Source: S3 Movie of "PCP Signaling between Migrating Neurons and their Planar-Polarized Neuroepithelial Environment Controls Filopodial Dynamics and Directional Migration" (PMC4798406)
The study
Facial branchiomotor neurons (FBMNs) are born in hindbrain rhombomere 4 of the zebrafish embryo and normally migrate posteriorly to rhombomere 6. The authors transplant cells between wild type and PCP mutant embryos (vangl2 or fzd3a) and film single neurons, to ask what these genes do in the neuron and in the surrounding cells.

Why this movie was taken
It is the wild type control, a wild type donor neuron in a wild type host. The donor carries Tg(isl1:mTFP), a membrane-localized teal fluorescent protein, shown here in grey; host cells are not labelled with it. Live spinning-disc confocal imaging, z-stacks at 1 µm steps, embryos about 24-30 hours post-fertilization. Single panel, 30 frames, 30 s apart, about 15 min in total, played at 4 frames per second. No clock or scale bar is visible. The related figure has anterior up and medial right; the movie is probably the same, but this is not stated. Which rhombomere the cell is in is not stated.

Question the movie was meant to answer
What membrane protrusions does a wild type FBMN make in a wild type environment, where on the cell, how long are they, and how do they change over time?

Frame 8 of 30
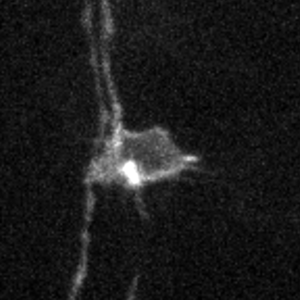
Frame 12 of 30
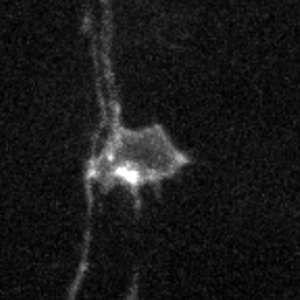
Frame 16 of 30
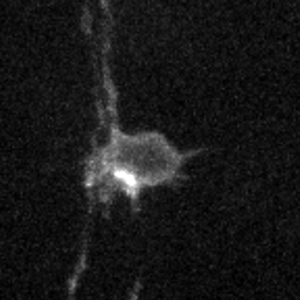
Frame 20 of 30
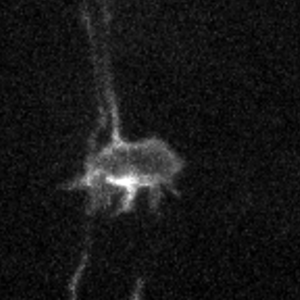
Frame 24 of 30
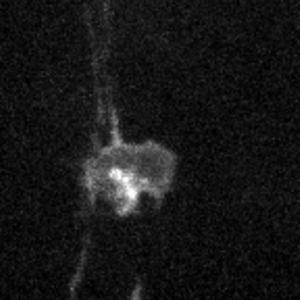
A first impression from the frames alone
Posterior reach looks capped at one level for about 12 min while the soma closes on it. Seen: the main posterior protrusion reaches nearly the same anterior-posterior level at frames 6, 9, 13, 17, 20, 24 and 27, although it changes from thin filopodium to stout protrusion to broad outgrowth. It shortens around frames 21-22 and re-extends to about that level. Its tip drifts laterally along this level instead of advancing. Only thin threads (frames 22, 23, 26, 27) go clearly farther posteriorly. The soma edges later shift posteriorly toward it. The notes recorded a fixed limit only for frames 24-28. Inference: a host cell, matrix feature or tissue boundary may stop thick protrusions but let thin filopodia through, or a lasting adhesion may set an anchor toward which the body moves. A preferred protrusion length is less likely, because the soma moves while the limit does not.

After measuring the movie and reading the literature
Posterior "cap" looks like ordinary stepwise advance
In one filmed zebrafish nerve cell, thin feelers first probe to about the same distance and a thicker outgrowth then advances into that zone while the back of the cell comes forward; feelers also pass beyond the zone, and no wall or anchor was visible or testable.

What cannot be tested comes first. The movie shows one wild type facial branchiomotor neuron making one advance step, without labels for host cells, matrix, rhombomeres or adhesions. None of the five other movies opened shows a comparable advancing wild type soma (0 of 5). The cause of any posterior limit is therefore inference.

The level is partly real. Drift is about 2 px or less. The faint central tip lies at y 208-217 in 13 of 13 frames from 6 to 18, and the stout front later rests at 213-214 in 6 of 6 frames from 24 to 29. The tip also slides about 25 px laterally. But a cap for 12 min is too strong. At a stricter brightness the tip reaches 210 in only 5 of 13 early frames, and frame 9, one the reader named, is at 195. In frames 25-30 threads pass 217 in 6 of 6 frames, and a medial filopodium reaches 225 at frame 23.

The thick front tells a different story from the thin tips. Measured at 14 px width it averages 195 before frame 19, then advances, slips back at 21-22 and pauses for about 3 min. Its slope over frames 6-30, 1.11±0.11 px per frame, matches the soma rear, 1.16±0.09. Against my reading, this depends on width: at 7 px the slope is 0.33±0.10 and at the stricter brightness 0.49±0.15, so narrow tips advance much less than the rear.

The reader rejected a limited protrusion length because the soma moved while the limit did not. For the early frames this fails, since the soma was not advancing. In frames 17-30 the result is mixed: the gap to the rear closes by 1.05±0.26 px per frame, while the gap to the medial posterior rim shows no detectable change (0.01±0.28, a loose bound).

Front extension followed by movement of the body is the usual cycle of migrating neurons (review), and these neurons are described as amoeboid. The paper reports short wild type filopodia averaging 224.5 s and proposes selective stabilisation, but in what I read it does not plot tip position in a fixed frame.

A barrier has little support: the donor-cell channel in S7A, apparently this cell, shows no visible transverse structure, though host cells and matrix are unlabelled. Adhesion near the front remains possible.

I conclude that ordinary protrusion-led advance is most likely (about 0.6), with a modest and partly selected coincidence of level. Several steps in several cells, with host and adhesion labels, would be needed to claim more.

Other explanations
1) Lasting adhesion or serial adhesions near the front toward which the soma is pulled: about 0.2. For: rear closes on the tip, level recurs, narrow tips move little. Against: tip slides about 25 px laterally, so not one fixed point; at background+50 it is short of the level in 8 of 13 frames. Untested: no adhesion reporter.
2) Host cell, matrix or tissue boundary that stops thick but not thin protrusions: about 0.1. For: sliding along one level, a thin lateral thread at y about 212-216 in frames 25-30. Against, weakly: the donor-cell channel of S7A, apparently this cell near the movie start, shows oblique fine processes and no visible transverse structure, but host cells and matrix are unlabelled. Thick protrusions did not reach the level before frame 17.
3) Limited protrusion length: part of the best explanation. The reader dismissed it because the soma moves while the limit does not; that argument fails for frames 6-16, when the soma does not advance, and is inconclusive later, since the result depends on front width and on whether rim or rear is used.
4) Drift, bleaching or threshold artefact as the whole cause: about 0.1. Drift is about 2 px or less; frame choice and brightness cutoff strongly affect how constant the level looks.

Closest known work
Nearest opened for the mechanism: PMC7490296 (review): neurons alternate leading process extension and soma translocation, with tension and adhesion. Same: front and soma move in separate steps. Differs: long bipolar leading processes, not FBMNs. Left as new: only one FBMN in which filopodial maxima and the later stout front rest within a few px, cause unknown.
PMC4798406 (source, opened): same cell; lifetime, length, angle; no fixed-level analysis in passages read.
PMC2857861 (opened): FBMNs move in an amoeboid manner without a prominent leading process; about half the tracked cells (7 of 14) change speed, within about 7 µm of the r4-r5 boundary; laminin basement membrane is substrate and boundary. Differs: hours scale, ventral boundary, no stop for single protrusions.
PMC5055392 (opened): Cadherin-2 in FBMN collective migration; no plateau in passages read.
Abstract openings only: PMC11790904, PMC3062553, PMC4167701, PMC4589889. PMC6634710 (leading tip drives soma) not in the open collection.

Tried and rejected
Directional reach from a fixed origin: confounded by axons and neighbours, and no moving comparison cell. Opening-based soma edges: merge with protrusions; replaced by column-wise edges and a kymograph. Lower-axon registration: jumped. Lateral bands: left band contaminated by the descending axon; right band reaches 225 at frame 23, so no common posterior limit across the cell. My first draft listed the short frames unclearly and gave the width-dependent slope only in the form that favoured my reading; both are corrected here.

